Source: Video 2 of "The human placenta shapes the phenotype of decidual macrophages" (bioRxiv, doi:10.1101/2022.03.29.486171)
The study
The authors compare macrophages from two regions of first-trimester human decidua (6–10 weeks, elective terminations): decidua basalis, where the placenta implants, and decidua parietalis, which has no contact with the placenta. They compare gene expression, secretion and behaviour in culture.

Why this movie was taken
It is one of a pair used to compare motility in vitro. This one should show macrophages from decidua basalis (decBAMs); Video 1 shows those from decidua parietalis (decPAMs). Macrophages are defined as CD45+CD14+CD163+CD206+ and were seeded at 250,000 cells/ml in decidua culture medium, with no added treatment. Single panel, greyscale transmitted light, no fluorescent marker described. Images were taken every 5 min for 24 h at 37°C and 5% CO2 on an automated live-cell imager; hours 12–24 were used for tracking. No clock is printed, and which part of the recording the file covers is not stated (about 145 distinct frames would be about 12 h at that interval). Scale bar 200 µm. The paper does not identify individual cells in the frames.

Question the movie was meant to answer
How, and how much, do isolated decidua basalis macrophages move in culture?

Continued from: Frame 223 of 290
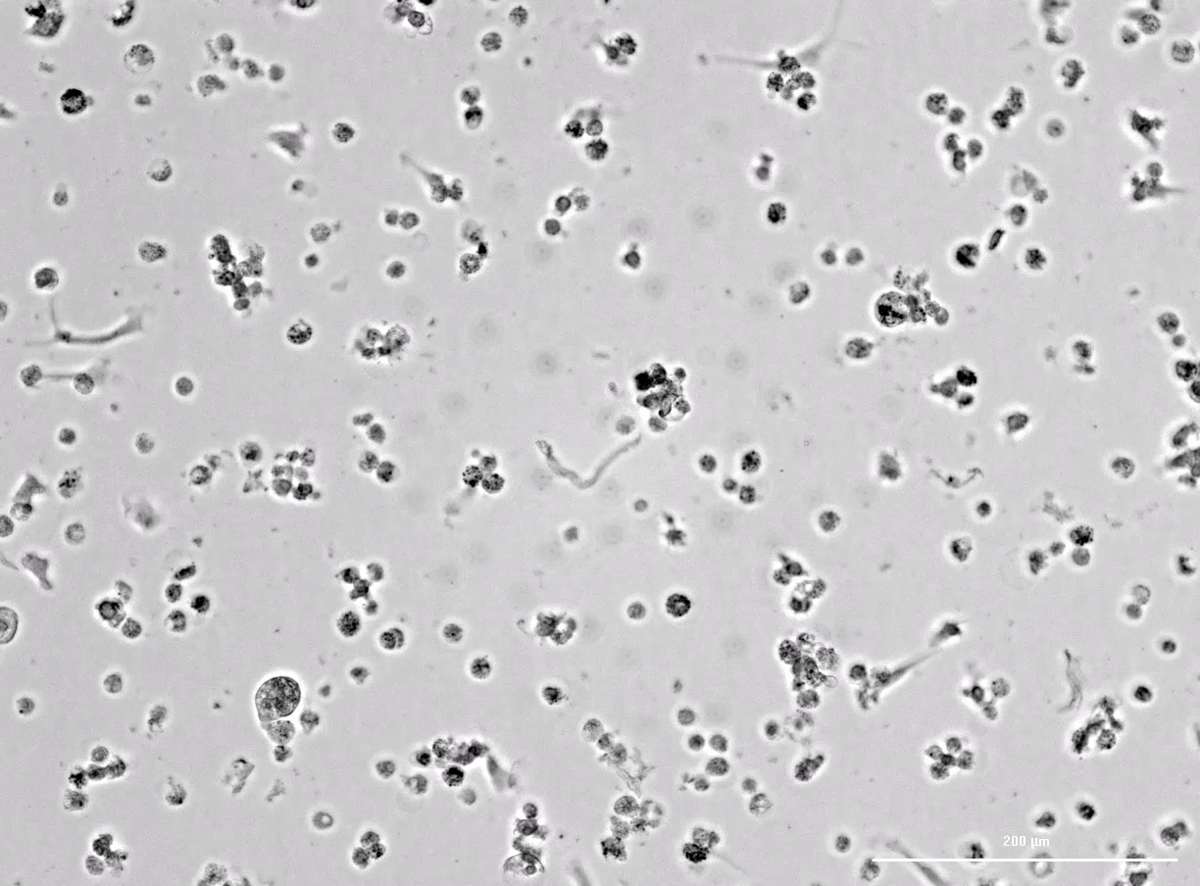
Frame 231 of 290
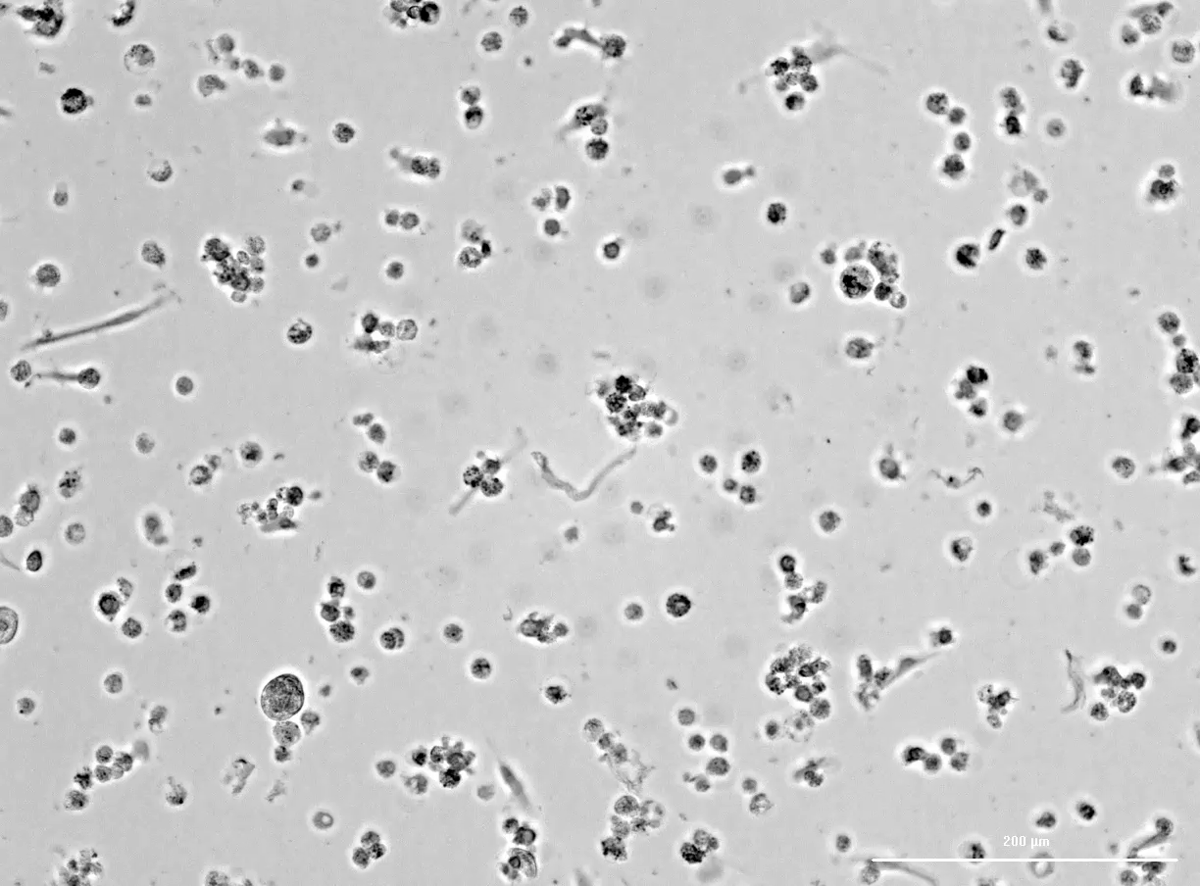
The active minority keeps switching between flattened and rounded states over about 20 min (at the assumed interval). At far left, an angular cell draws in its side arm and straightens into a spindle about 105 µm long, probably as one axis of traction wins. Nearby, at least two pale, flattened cells compact into darker, rounded ones, so spreading is reversible and rounding again need not mean death.

Beneath the four-cell group left of the bent strand, a short lower process withdraws, then returns within the last 5–10 min together with an opposing one, supporting a hidden adherent cell. In the lower half, a spread cell separates from a clump's edge and becomes a spindle, while the clump it leaves behind tightens.

The large patchy cell shifts about 30 µm with its group, back to where it had been before, and ends encircled by smaller cells. It remains intact, further evidence against engulfment. Near the top, the cluster loses one of its two opposing processes within about 5 min, as tether release or rapid contraction would produce, and a short one begins to replace it.

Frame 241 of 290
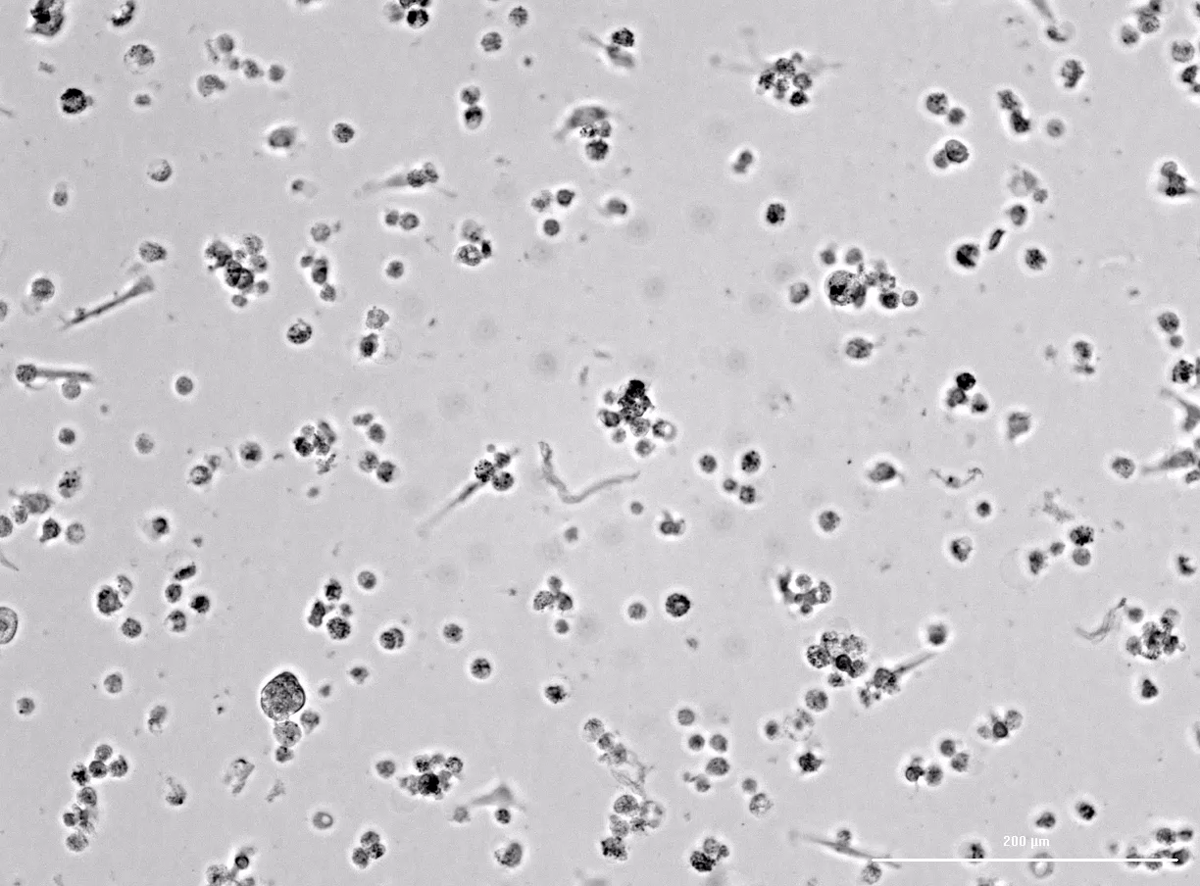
The crawling minority now drags other material clearly, over about 25 min (at the assumed interval). In the lower right, the cell cluster beside a pale strand travels about 35 µm upward with the strand in tow, then moves sideways and leaves it behind within the last 5–10 min. The strand is therefore movable and gripped only reversibly, probably by integrins under actin-myosin tension.

Left of centre, two groups each travel about 50 µm, one shedding companions and the other moving mostly in the final 10–15 min. The hidden cell left of the bent strand withdraws one of its opposing processes and keeps the other, about 50 µm long, so one axis now dominates.

At far left, the long spindle shortens to about 65 µm, drawing in its lower end steadily, by a little under 2 µm/min, while its upper end widens into a small fan. That gradual shortening fits continuous rear retraction toward a new front better than a sudden loss of adhesion. Two isolated round cells on the right flatten in place, so some stationary cells are viable. The large patchy cell is briefly obscured, then reappears intact.

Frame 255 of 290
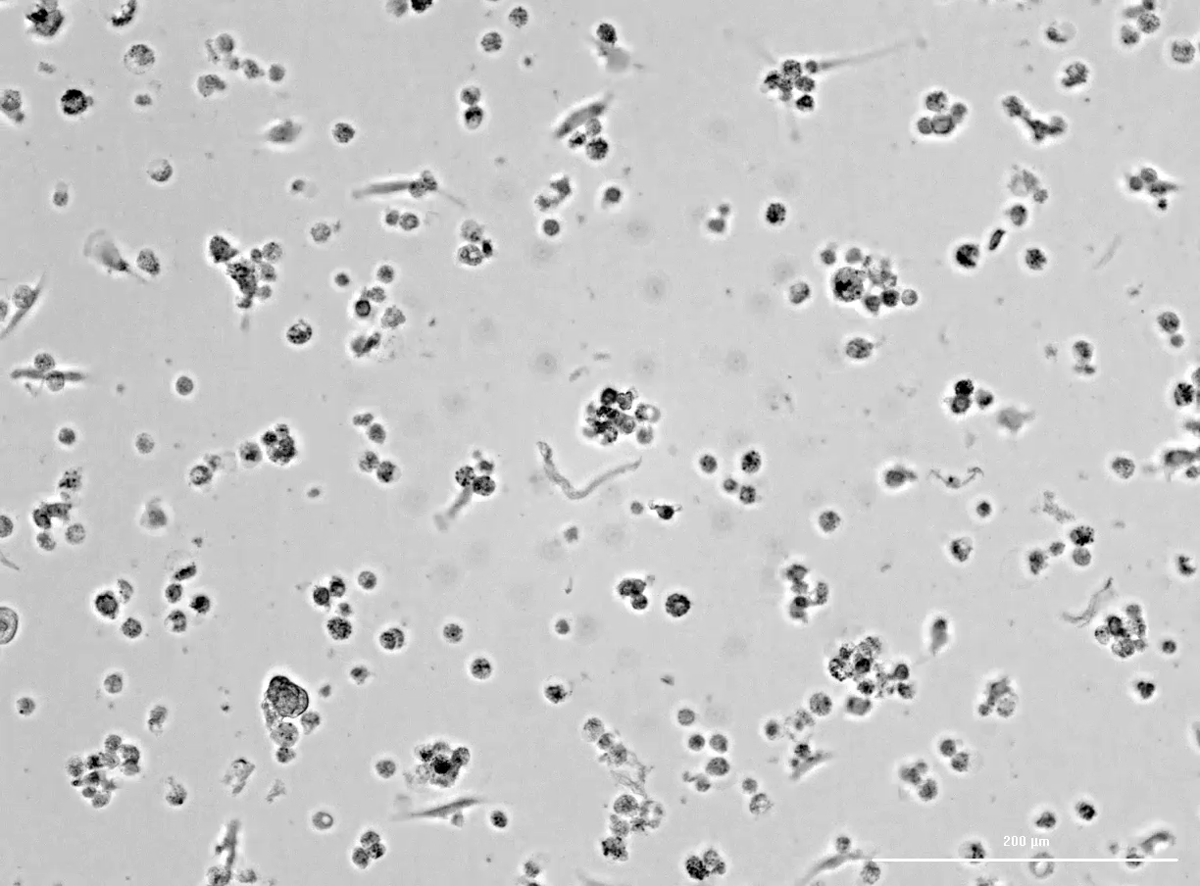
The crawling minority keeps losing one polarity and building another over about 35 min (at the assumed interval). At far left, the long spindle shrinks to its upper end within 5–10 min, and a broad fan with a thin tail then spreads there, probably the same cell. Its dominant axis was therefore temporary: contraction apparently cleared the old shape before actin built a wide new front. Near the top, the cluster loses its left process and extends another about 75 µm on the opposite side, mostly in the last 10–15 min.

Below the bent strand, a small group leaves one round cell behind and moves about 50 µm to a stationary dark cell, mostly in one 5–10 min burst, as release of held tension would allow.

In the lower right, the tethered spindle collapses into the large clump; the upper cell ends separate and elongated. The dark cluster tightens into a rosette, while the large patchy cell remains intact.

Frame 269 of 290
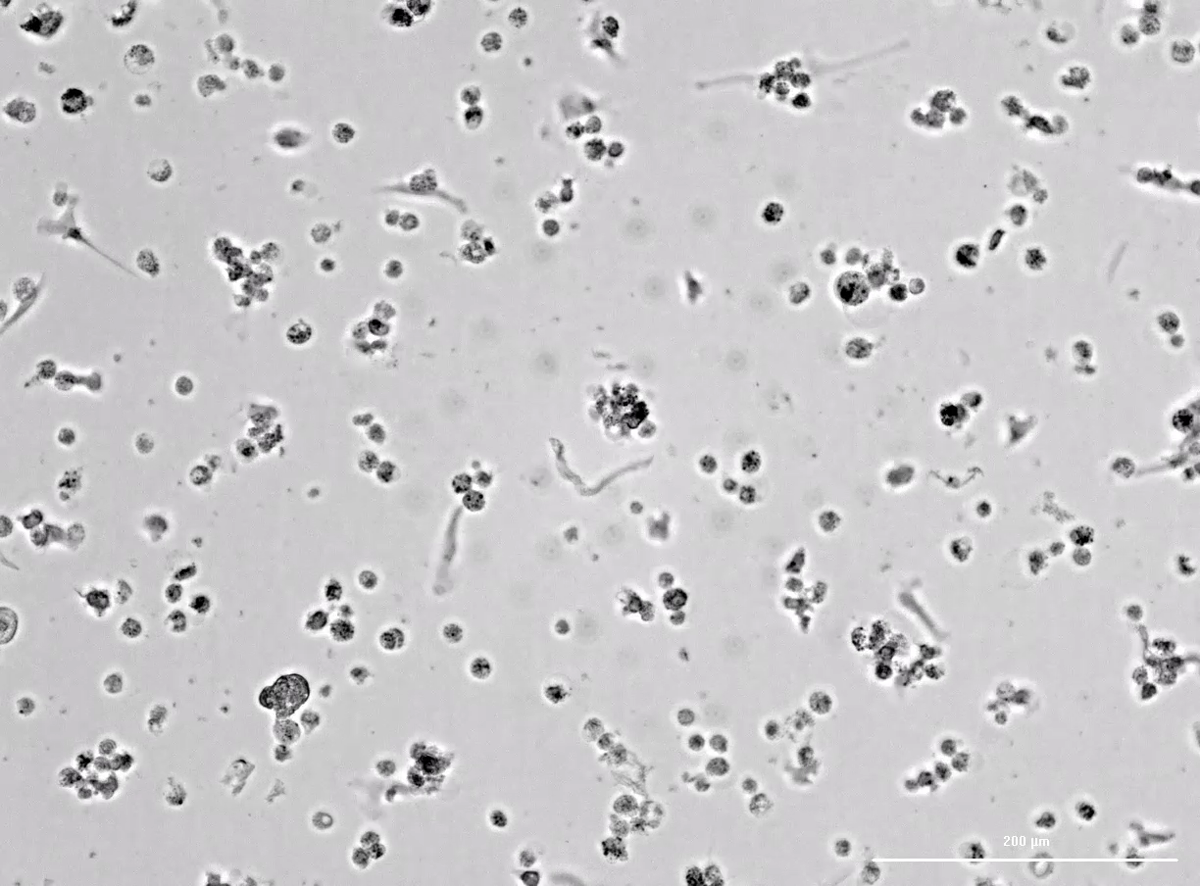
The crawling minority keeps pushing fronts out and drawing rears in over about 35 min (at the assumed interval), and hidden crawlers become easier to see. Left of the bent strand, the spread cell lengthens steadily from about 30 to 60 µm while its three rounded companions barely move; it now lies mostly clear of them, strengthening the hidden-adherent-cell reading.

At far left, the fan-shaped cell moves about 25 µm away from its thin tail, which lengthens while its tip almost holds: a new front advancing against delayed rear release. Right of centre, a small cell crawls alone, doubles back and gains about 45 µm net.

Near the top, the cluster regains a second process within 5–10 min, opposite the persistent one, so traction is again split and travel is small. In the lower right, the strand-associated cluster jumps about 30 µm late, perhaps dragging its strand. The rosette loosens, then recompacts, and many isolated round cells stay put.

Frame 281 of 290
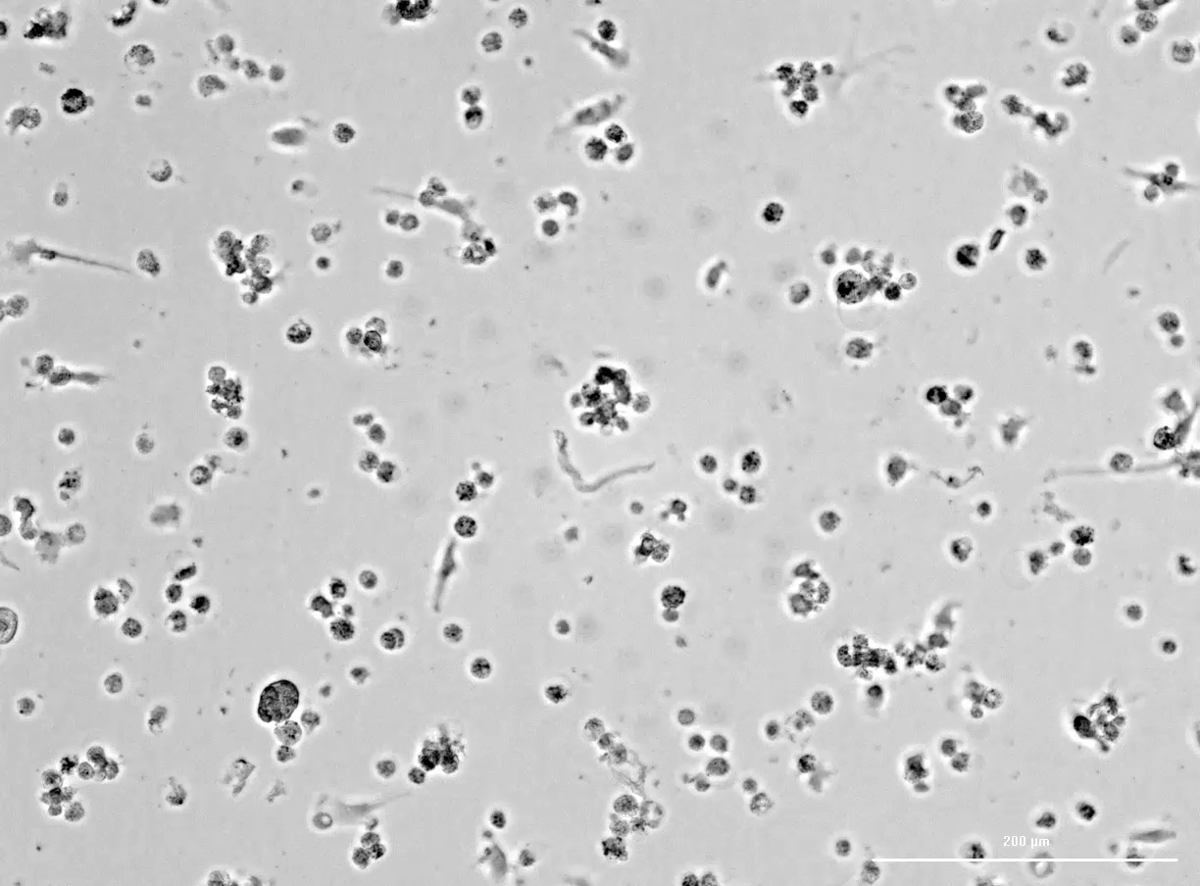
Hidden crawlers leave their rounded companions and pull on new contacts over about 30 min (at the assumed interval). In the lower half, a pale, spread cell emerges from beneath a dark clump and crawls roughly 40 µm away, its tail still pointing back, strong support for the hidden-adherent-cell reading. At far left, the fan-shaped cell advances about 35 µm while its tail tip holds, stretching the cell to about 80 µm; the front is still outrunning rear release.

In the lower right, a small group becomes bridged to the large clump for 5–10 min, then separates, probably as tension breaks weak adhesion. The strand-associated cluster travels about 50 µm, mostly in the first 15 min, shedding round cells. At the right edge, a thin process lengthens by about 50 µm past a stationary round cell.

The dark rosette opens into a ring, and the largest cell again loses its bulges, ending smooth and oval. Many isolated round cells remain still.

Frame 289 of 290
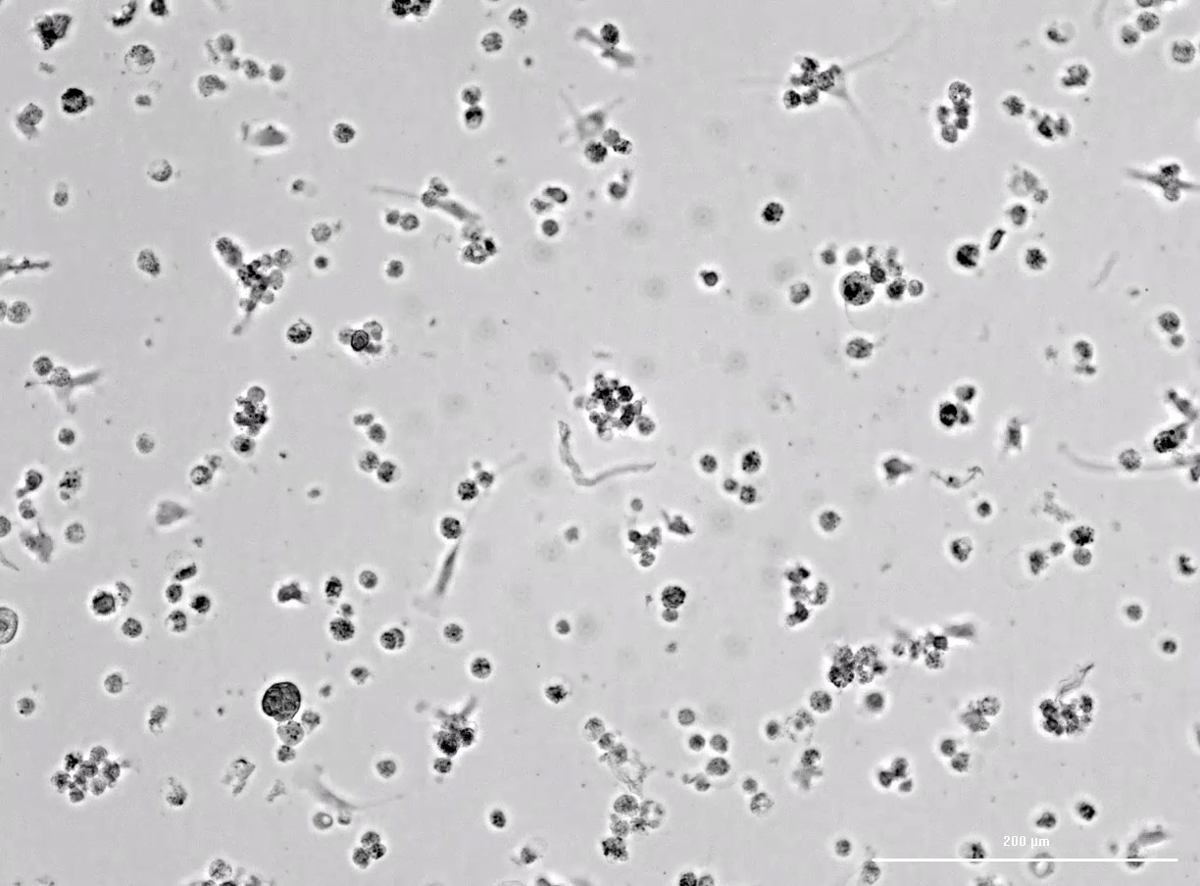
The crawling minority completes several moves over about 20 min (at the assumed interval), and the clearest is a delayed rear release. At far left, the fan-shaped cell holds its tail tip for the first half of the interval, then pulls it in by roughly 45 µm over the last 10 min as it slides out of the field, as adhesion failure followed by myosin contraction would produce.

Near the top, the cluster gains a third process, and a spread body now shows beneath its round cells, supporting one hidden cell pulling along several axes. Left of the dark rosette, another group likewise puts out a downward arm. The ring recloses, and at lower left two groups merge within about 10 min. The strand-associated cluster shifts about 20 µm with a strand still attached.

The largest and patchy cells remain intact, and about a third of the cell bodies seen at the start still lie in place with the same internal texture. These cells' motility is therefore uneven: mostly reshaping and regrouping, with brief bursts of travel.

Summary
Isolated decidua basalis cells behave as a mixed population: a crawling, adherent minority reshapes a largely rounded, stationary majority. The times assume 5 min per image with each shown twice, giving about 12 h. Flat, spread cells, often hidden beneath rounded companions, extend processes, grip and contract, probably through actin, integrins and myosin. Groups therefore stretch, split and rejoin throughout. By about 1.5 h (frame 37) a matrix-like strand had sunk into the field, and cells later pulled on it. By about 5 h (frame 117), a clump and several multipolar cells had formed. At about 7.8–8.5 h (frames 187–203), strand pulling was clearest and cells made clearer journeys. From about 9.6 h (frame 231) to the end, long spindles, opposing processes and exposed carrier cells became prominent. The dark cluster changed members yet drifted roughly 140 µm overall, while the largest cell, mostly moved by what was attached to it, finished only about 30 µm from its start.

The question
The movie answers this partly. How they move is fairly clear: by protrusion, stretching and delayed rear release (frames 79–105, 255–289), alone or hauling attached cells (frames 187, 241, 281). Movement is bursty and frequently reverses. A solo cell reached about 4 µm/min (frames 197–203), but about a third of the cell bodies present at frame 1, including the loose foursome right of the bent strand, were still in place with the same internal texture at frame 289. A rough automatic tracking gave a median near 0.14 µm/min, with about a tenth of tracks above 0.5 µm/min; clusters hide individual paths, so these are guides only. The same rough measure gave a similar value for Video 1 (about 0.12 µm/min), so these two fields alone do not show the slower decBAM movement that the study reports from its own tracking. Identity and viability are unmarked, and the interval is assumed.

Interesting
First, spread cells repeatedly emerged from beneath rounded groups (frames 149, 269, 281), and one thin-walled remnant was hauled more than 100 µm between frames 59 and 149 without visible uptake. The carriers may be macrophages binding dying cells without engulfing them, or contaminating stromal cells. I am confident carriers exist, but not of their identity. Live CD14 and stromal labels, annexin V and a pH-sensitive cargo dye would separate these.

Second, cells pulled, bent and released strands (frames 187, 215, 241). If these are matrix remnants, the cells may remodel decidual matrix mechanically. The pulling is fairly secure; the strand's composition is unknown. Collagen or fibronectin staining, with myosin or integrin inhibition, would test this.

Third, one pale cell showed a clear, thin-walled balloon about 30 µm wide early on (frames 13–25) and again hours later (frames 111–125), before being lost among neighbours (frame 131). Recurrence favours a reversible bleb or a lasting swelling that turns in and out of view over a single lytic burst. My confidence is low. Propidium iodide imaging, LDH release and caspase-1 or gasdermin assays would distinguish them.

